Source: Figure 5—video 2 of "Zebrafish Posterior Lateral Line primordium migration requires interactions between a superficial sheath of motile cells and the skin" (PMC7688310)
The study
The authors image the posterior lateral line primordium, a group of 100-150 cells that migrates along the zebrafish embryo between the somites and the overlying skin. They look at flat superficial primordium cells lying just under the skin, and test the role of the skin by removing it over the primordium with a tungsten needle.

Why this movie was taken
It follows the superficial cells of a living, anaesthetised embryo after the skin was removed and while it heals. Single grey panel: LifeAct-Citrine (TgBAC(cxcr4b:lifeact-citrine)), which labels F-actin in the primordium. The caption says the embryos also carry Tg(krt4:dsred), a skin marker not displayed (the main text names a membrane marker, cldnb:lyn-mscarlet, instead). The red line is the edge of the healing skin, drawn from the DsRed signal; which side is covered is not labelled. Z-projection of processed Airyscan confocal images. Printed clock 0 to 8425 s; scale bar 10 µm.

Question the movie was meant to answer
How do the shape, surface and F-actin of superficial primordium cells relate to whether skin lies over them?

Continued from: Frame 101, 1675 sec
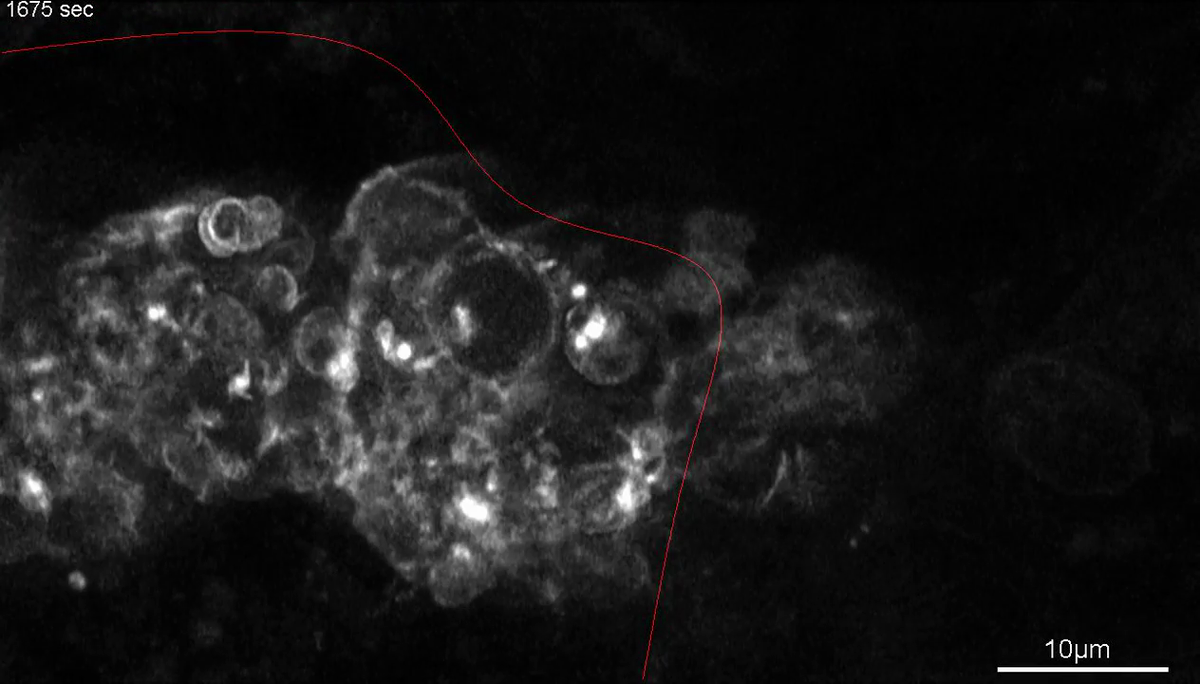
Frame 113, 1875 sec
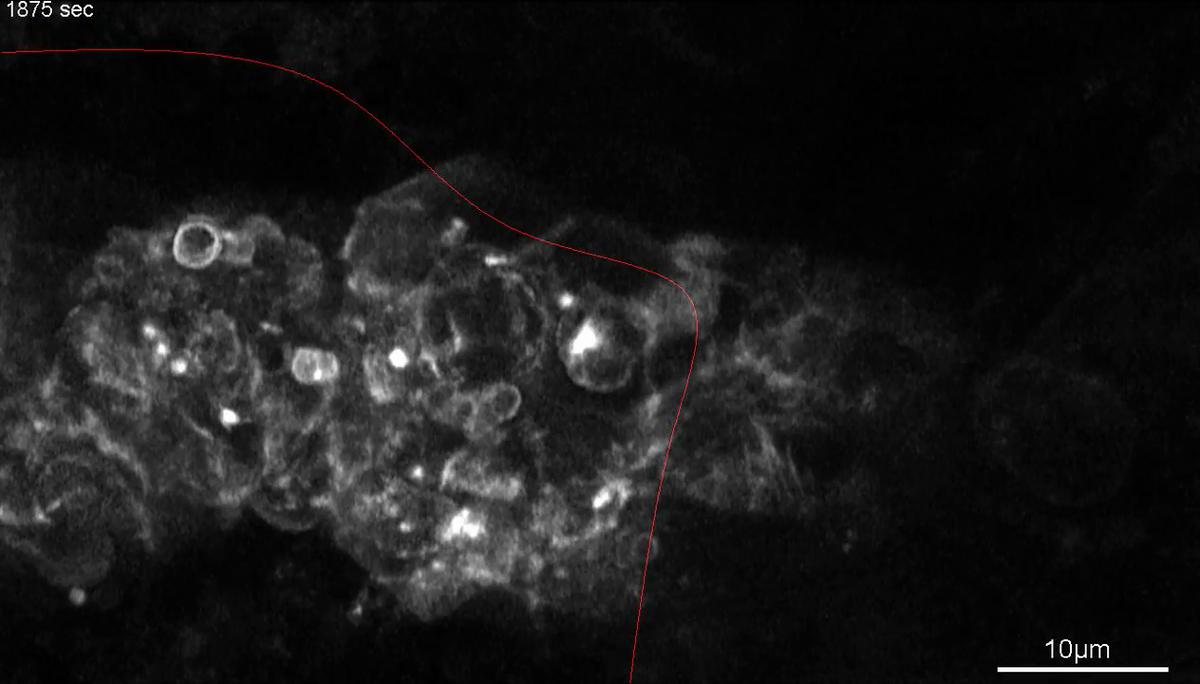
The covered protrusions keep spreading flat, now with organised F-actin, while the bare cells still bleb. The smaller spiky protrusion broadens into a sheet with parallel ribs by 1725 sec; these persist and it reaches about 9 µm past the skin edge. The ribs are probably actin bundles within a lamellipodium. The neighbouring fan extends faintly to about 15 µm. Along the flank, the rounded patch becomes pointed by 1825 sec and sends a thin sheet under the arriving skin, so shape tracks cover there too. The edge gains only about 1.4 µm at the tip.

In the open, the rear-flank bleb shows nested rims at 1700 sec, supporting repeated membrane detachment. A dim bulge buds beside it, gains a bright rim by 1775 and persists as its neighbour shrinks; pressure may be shifting between them. A mid-group bleb collapses to a knot within 25 seconds, another contracts over minutes. The 8 µm sphere's outline is now broken and crossed by actin strands, so its cortex may be reorganising.

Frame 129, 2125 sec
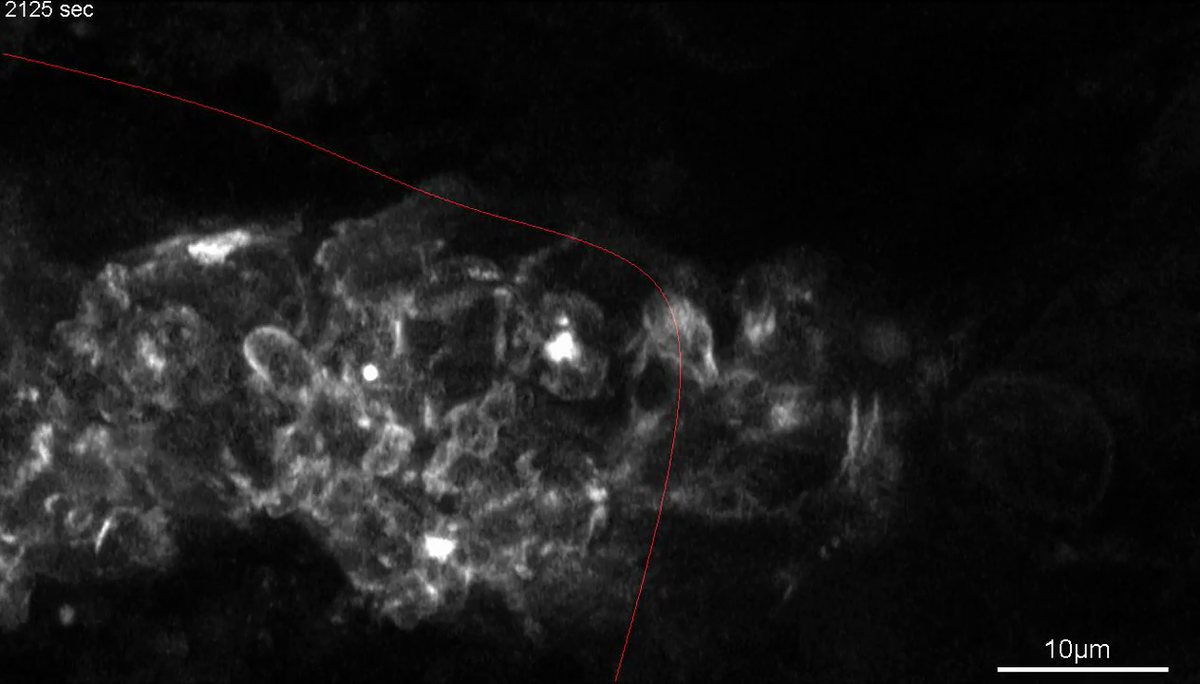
The covered protrusions keep reorganising their F-actin under the skin, while uncovered membrane continues to bleb. By 2050 sec a cluster of parallel actin bundles forms near the front, about 10 µm past the edge, and is still distinct at 2125. At the edge itself a rounded protrusion becomes an arched, ribbed actin band by 2000. The ribs may be bundles or ruffles, and the wider sheet has become patchier without advancing, so covered protrusion is persistent but not steady spreading. The angular flank patch stays flat where it meets the skin.

In the open, a mid-group bleb collapses to a knot within 50 seconds; a dim bulge follows nearby and becomes a bright-rimmed 4 µm oval. The paired rear-flank blebs contract into a dense streak over about two minutes. The 8 µm sphere is now an angular hollow, weakening my rounded-cell-body reading.

The skin gains 3 to 4 µm beside the rear flank without reaching those blebs. At the tip, the cells shift at least as far as the edge, so cover does not improve.

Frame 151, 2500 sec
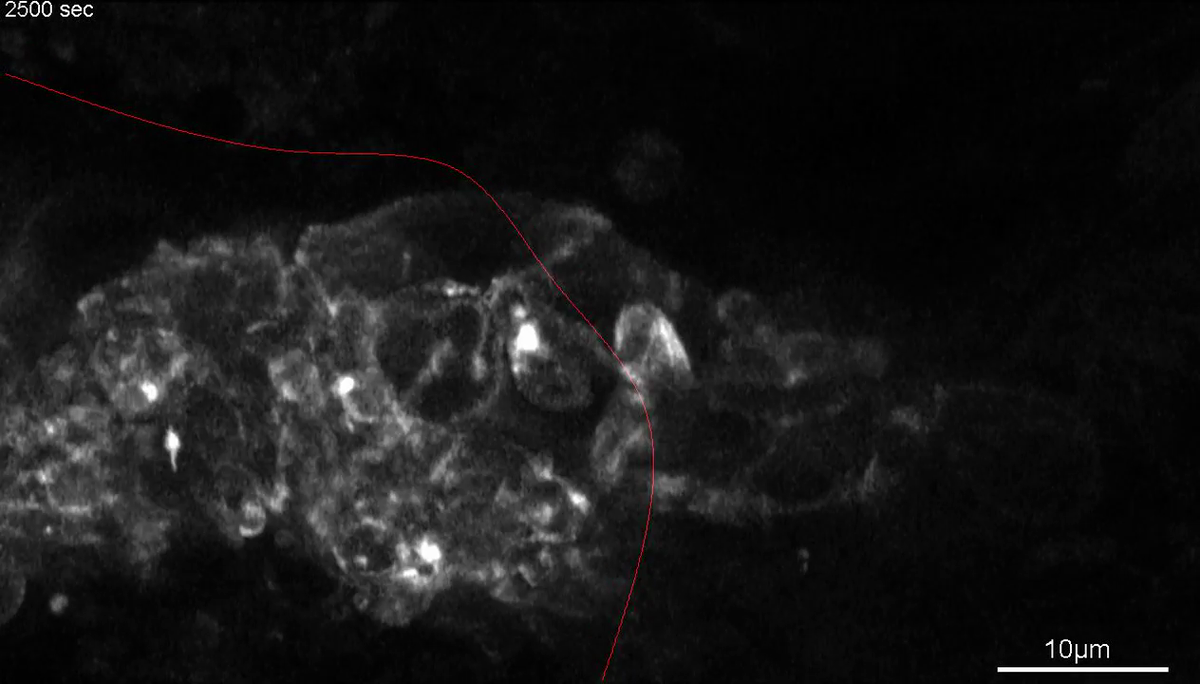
The superficial cells now form their broadest flat protrusion where skin passes over the flank. The angular patch there gives rise to a thin, low-actin sheet that spreads from about 2250 sec and by 2500 reaches roughly 6 µm past the edge. The skin gains 3 to 4 µm at this shoulder and about 2 µm at the tip but slips back slightly just behind, and the sheet stays smooth in its bare part too. Flatness may therefore survive once part of a sheet is anchored.

Cover does not fix F-actin organisation: the parallel bundles thin and are nearly gone by 2500, while the arched band passes under the edge still compact and ribbed.

In the open, the oval bleb collapses by 2250. A new one there grows to 3.5 µm by 2375 and crumples by 2500. A bulge on the lower flank gains a bright rim by 2425, then contracts. The angular hollow has rounded again to about 7 µm, so a cell body, or a space between cells, remains possible.

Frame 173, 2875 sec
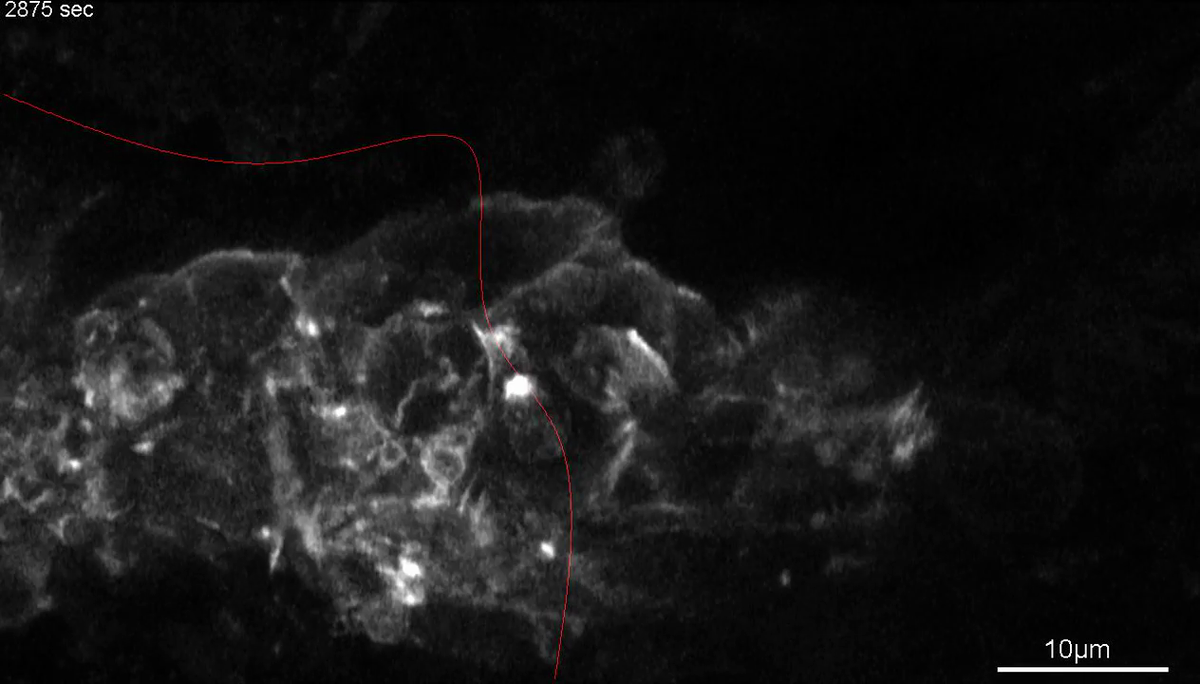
The skin now passes over the rounded end itself, and the F-actin there opens from compact shapes into overlapping flat sheets. The edge advances about 5 µm near the tip (0.8 µm/min) but barely at the rear flank. Beneath it, the ribbed oval stays compact until 2675 sec, then unfolds into a wider, hollow arch by 2875, while a thin sheet with an arched F-actin margin broadens around it. This delayed unfolding fits adhesion or confinement building up under skin. A dim bulge at the tip, carrying a bright body, fades as the edge reaches it, so its cortex may be flattening. At the far front, parallel actin bundles re-form from 2575 sec and brighten, so their earlier loss was turnover, not an end to protrusion.

In the open, a mid-group bleb gains a bright rim by 2625 sec and collapses by 2750; another rimmed bleb sits nearby at 2875. Part of the bare rear flank becomes smooth-edged, so the match between cover and shape remains imperfect.

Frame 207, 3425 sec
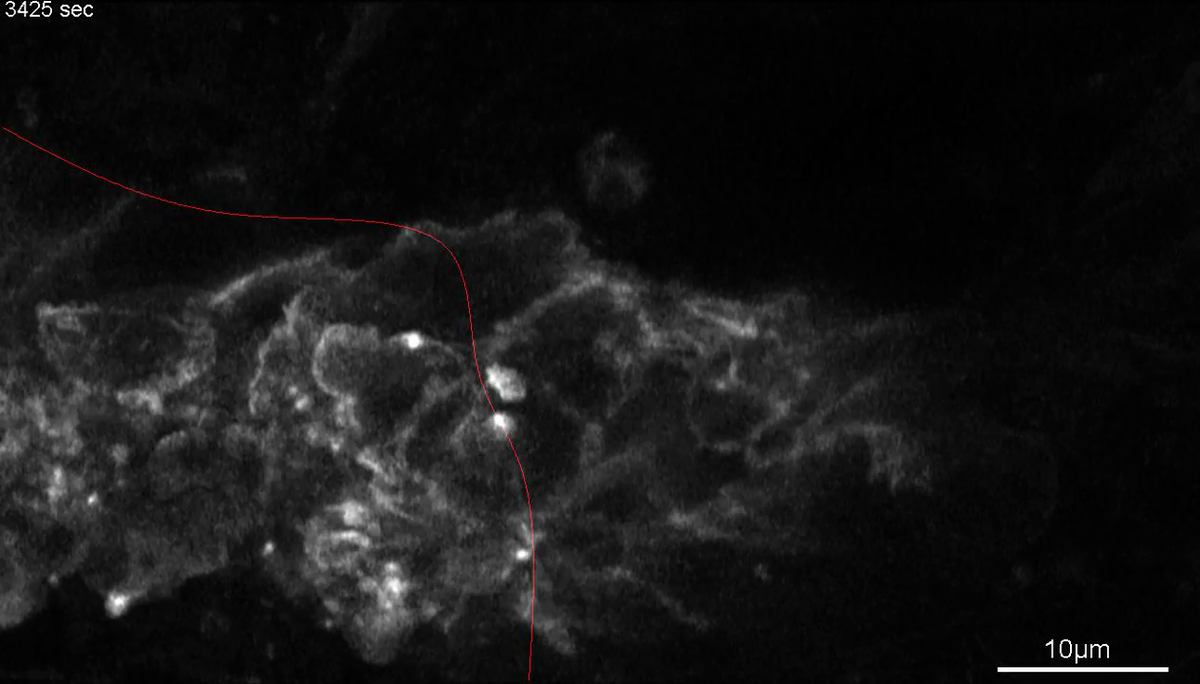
The superficial cells under the skin complete a change from compact to spread F-actin, though not smoothly. The ribbed oval beneath the skin contracts again after 2875 sec and by 3150 is a rimmed, rounded body about 5 µm long, so its earlier unfolding was reversible. It then hollows, and by 3325 is a faint ring that has merged into a flat actin network by 3425. Rounding can thus recur under cover, and flattening probably takes minutes of cortex disassembly and re-spreading.

The frontmost parallel bundles disperse, while long actin strands fan out from the skin edge on the lower side from about 3150 and persist, suggesting bundles within spreading protrusions.

The skin gains 2 to 3 µm at the tip and 3 to 5 µm along the upper flank, where it just meets a thin sheet. Nearby, still-bare flank cells are also angular and flat by 3425.

Elsewhere in the open, the rimmed mid-group bleb collapses by 3050, and a rounded lower-flank bulge at 3325 shrinks by 3425. The large hollow becomes a smaller rimmed lobe with stretched strands.

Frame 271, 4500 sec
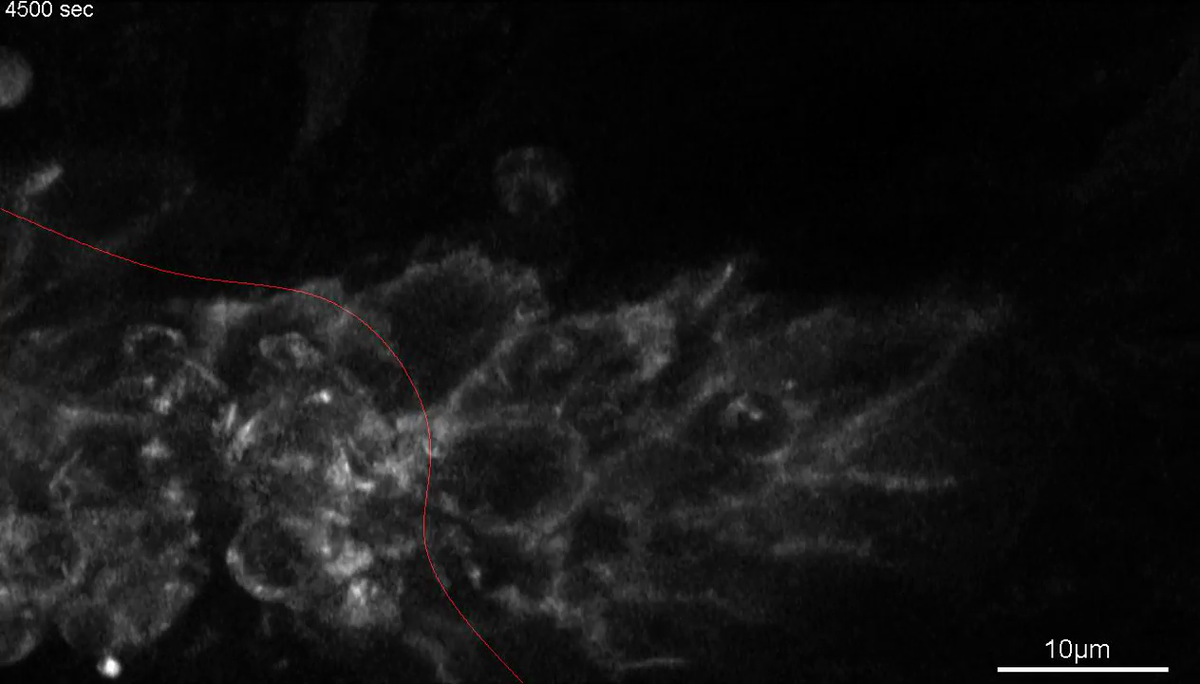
The superficial cells beneath the skin now spread into broad angular shapes, with actin bundles fanning forward. The mixed network gives way to long strands from about 3625 sec. By 4500 sec distinct F-actin reaches about 33 µm past the skin edge, up from roughly 24 µm; its front gains 3 to 4 µm and the healing edge supplies the rest. A short comb of parallel ribs at 4325 is lost by 4500, so the bundles still turn over. Near the edge, actin borders an 8 µm flat hollow, probably a spread cell rather than a bleb. Farther forward, a ring around a bright spot suggests some rounding persists under cover.

Bare cells remain rounded, but blebbing looks slower. A smooth oval of 5 to 6 µm shrinks by 4150 and fills with patchy F-actin, while a 5 µm rimmed bulge lasts from 3975 to 4500 without collapsing. A cleft opens between rounded clusters, perhaps from contraction.

Of two bright bodies at the edge, the smaller fades by 3850. The larger, just inside the skin, becomes a smooth, bright-rimmed sphere about 2 µm across at 3775 to 3900 and collapses into the actin at the edge by 3975. That fits a contracting bleb better than a cleared fragment, and is a further case of rounding at the margin of cover.

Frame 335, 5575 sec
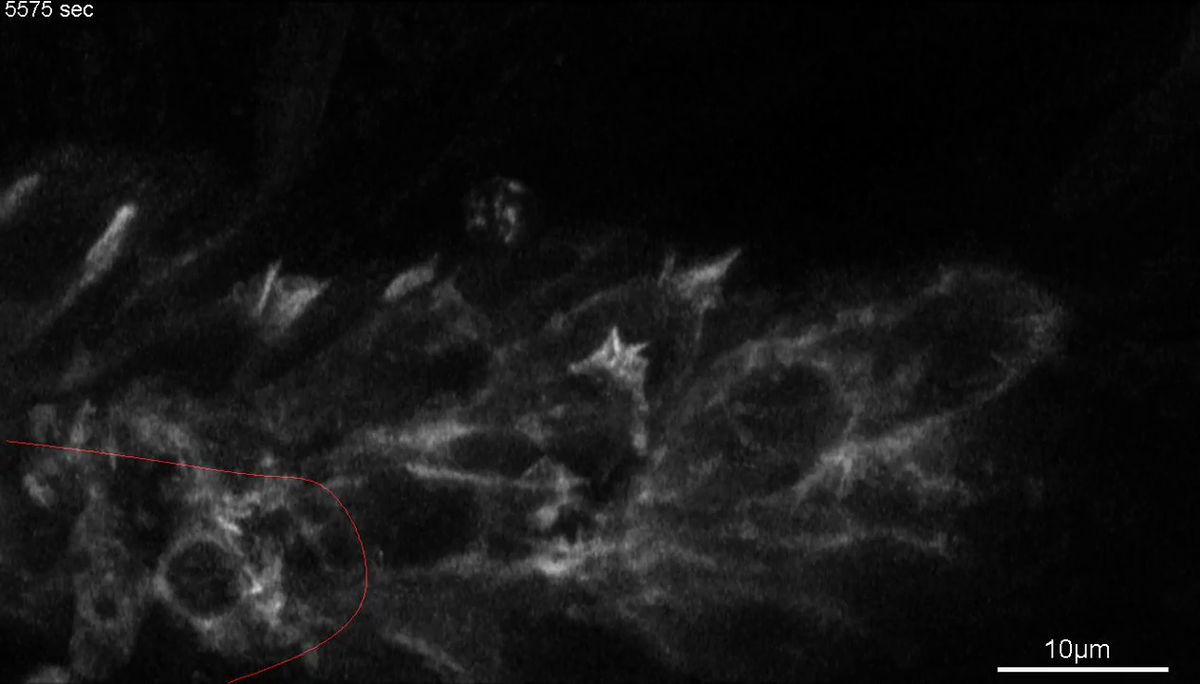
Skin closes over the group from both flanks and the front, newly covered superficial cells become flat and actin-ribbed, and the covered cells begin to move forward. From roughly 5000 to 5250 sec the tissue under the skin reverses its earlier backward slip and advances at about 0.3 µm/min, while the rounded body in the bare part still slips back about 0.2 µm/min. Movement therefore divides near the skin edge, as expected if skin supplies traction, although this is untested.

Healing along the upper flank gains about 3 µm by 4825 sec, almost stops until 5225, then moves about 8 µm at 1.4 µm/min; the edge also curls in from the lower side, leaving a narrow bare tongue. Rounded bulges of 4 to 5 µm on the upper flank at 4675 to 5025 sec lose their rims by 5225 to 5375, minutes before the edge passes them. Perhaps flattening begins through covered neighbours, or thin skin extends beyond the drawn line. Just beneath the skin, ribbed F-actin combs form by 5025, probably lamellipodial bundles, and later narrow into spiky patches.

Farther forward, the covered ring around a bright spot disappears as strands spread into broad cell outlines; their front advances about 4 µm.

In the tongue, a rimmed 5 µm bulge persists throughout, favouring a rounded cell body or stalled bleb. No clear bleb cycle appears, though brief ones could be missed.

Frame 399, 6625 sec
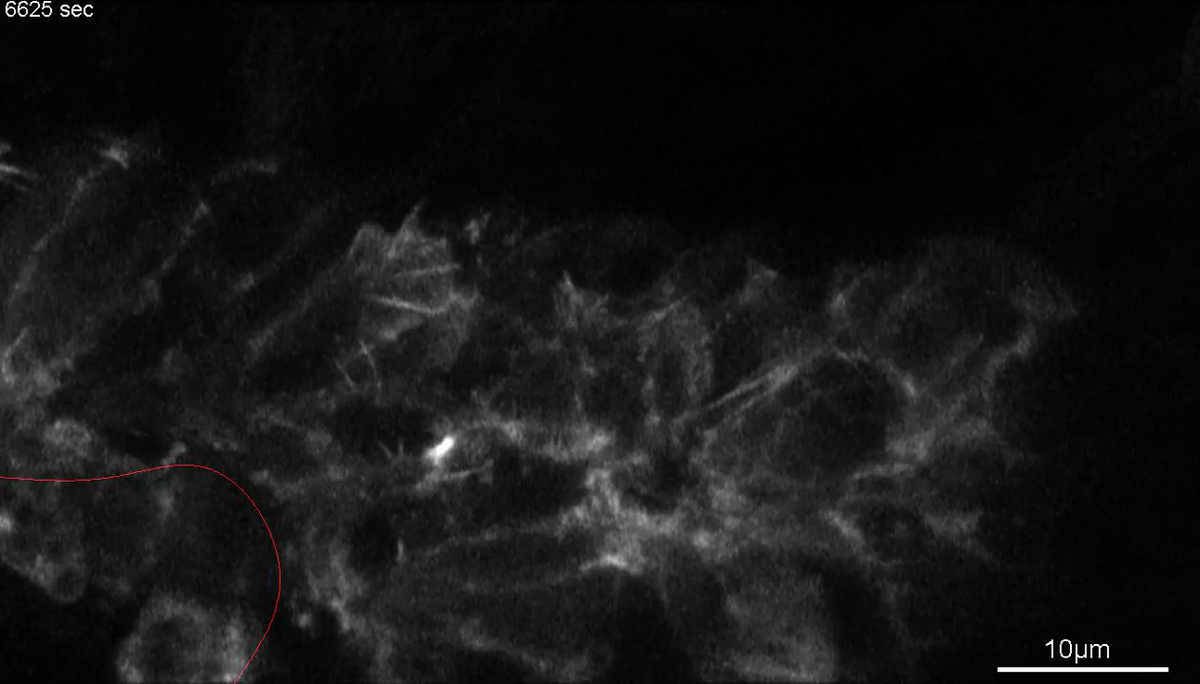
The covered superficial cells now move forward while rebuilding their lamellipodia, and skin closes further around the bare tongue. An F-actin fan near the upper margin and an actin-poor hollow mid-group each advance about 7 µm (0.4 µm/min). The rounded body in the tongue slips back about 2 µm instead, and specks outside the group do not advance, so whole-field drift cannot explain the movement. Covered cells migrating away from bare ones fits a need for skin as a surface to pull on, though the bare cells could also be held back by damage. The F-actin front advances less than 1 µm, so the covered cells gather behind it. The skin edge draws back about 5 µm at the tongue's tip (0.3 µm/min) and 2 µm along the upper flank.

Under the skin, ribbed F-actin fans open, fold and re-form. The one near the upper margin spreads by 5925 sec, narrows by 6150 and is a broader fan at 6625; a mid-group comb appears at 5925 and is gone by 6275. This resembles lamellipodia being rebuilt, with ruffling or retraction between. A small scalloped loop at 6450 precedes an intense spot at 6625, possibly local contraction, but the link is unproven.

Cover and shape still match imperfectly: a lobed clump sits just beneath the skin. In the tongue, the rimmed round body persists, shifts toward the lower side and enlarges to about 7 µm, favouring a rounded cell body over a stalled bleb.

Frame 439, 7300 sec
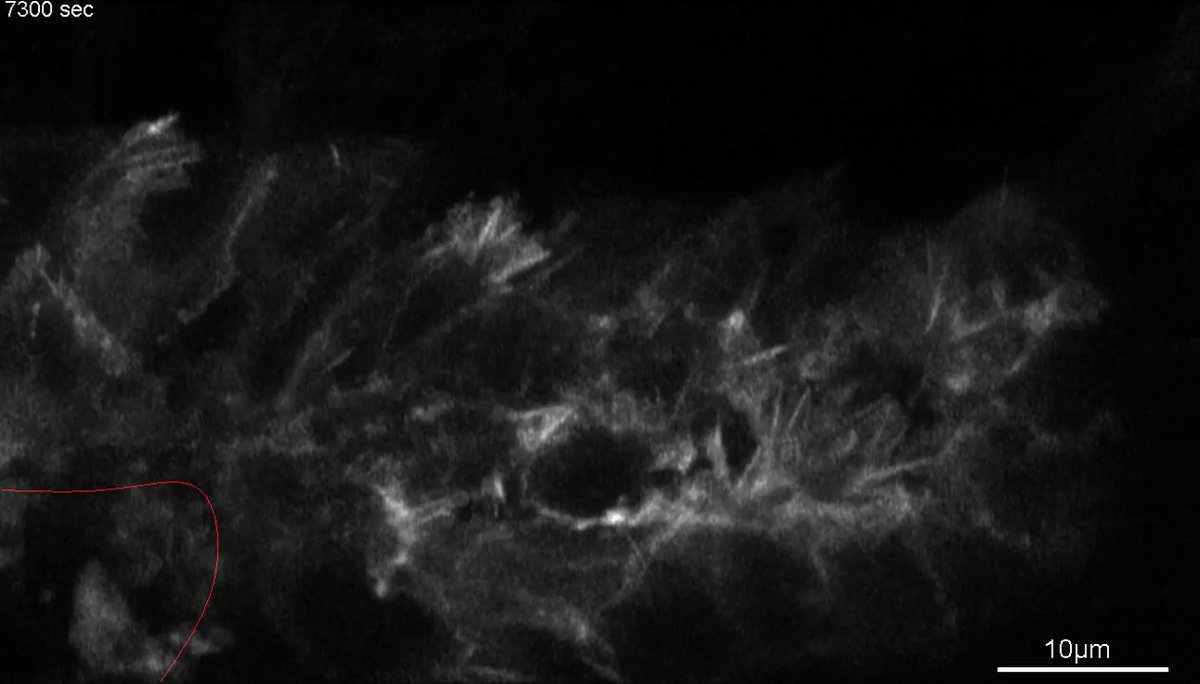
The covered superficial cells keep moving forward and rebuilding lamellipodia, and the last large rounded body in the bare tongue loses its shape. It keeps its F-actin rim and hollow until 6975 sec, then fills in by 7175 and is an angular patch by 7300, mostly still bare. Cover is therefore not strictly needed for this change, though a covered neighbour or out-of-view skin could contribute. The tongue retreats about 3.6 µm, again near 0.3 µm/min.

Under the skin, the fan at the upper margin narrows by 6850, reopens and sits about 5 µm farther forward by 7300 (0.5 µm/min). A new curved, ribbed sheet builds on the upper flank from 7075. The intense spot gives way to ribbed actin by 6750, so it was transient, as local contraction or ruffling would be.

Mid-group, the dark hollow advances about 3.5 µm as an actin arc with spikes, probably microspikes, borders it, then contracts to about 7 µm; it could be a flat cell's interior or a gap. The frontmost F-actin advances only about 1.5 µm, so the body of the group moves faster than its front and the covered cells continue to gather behind it.

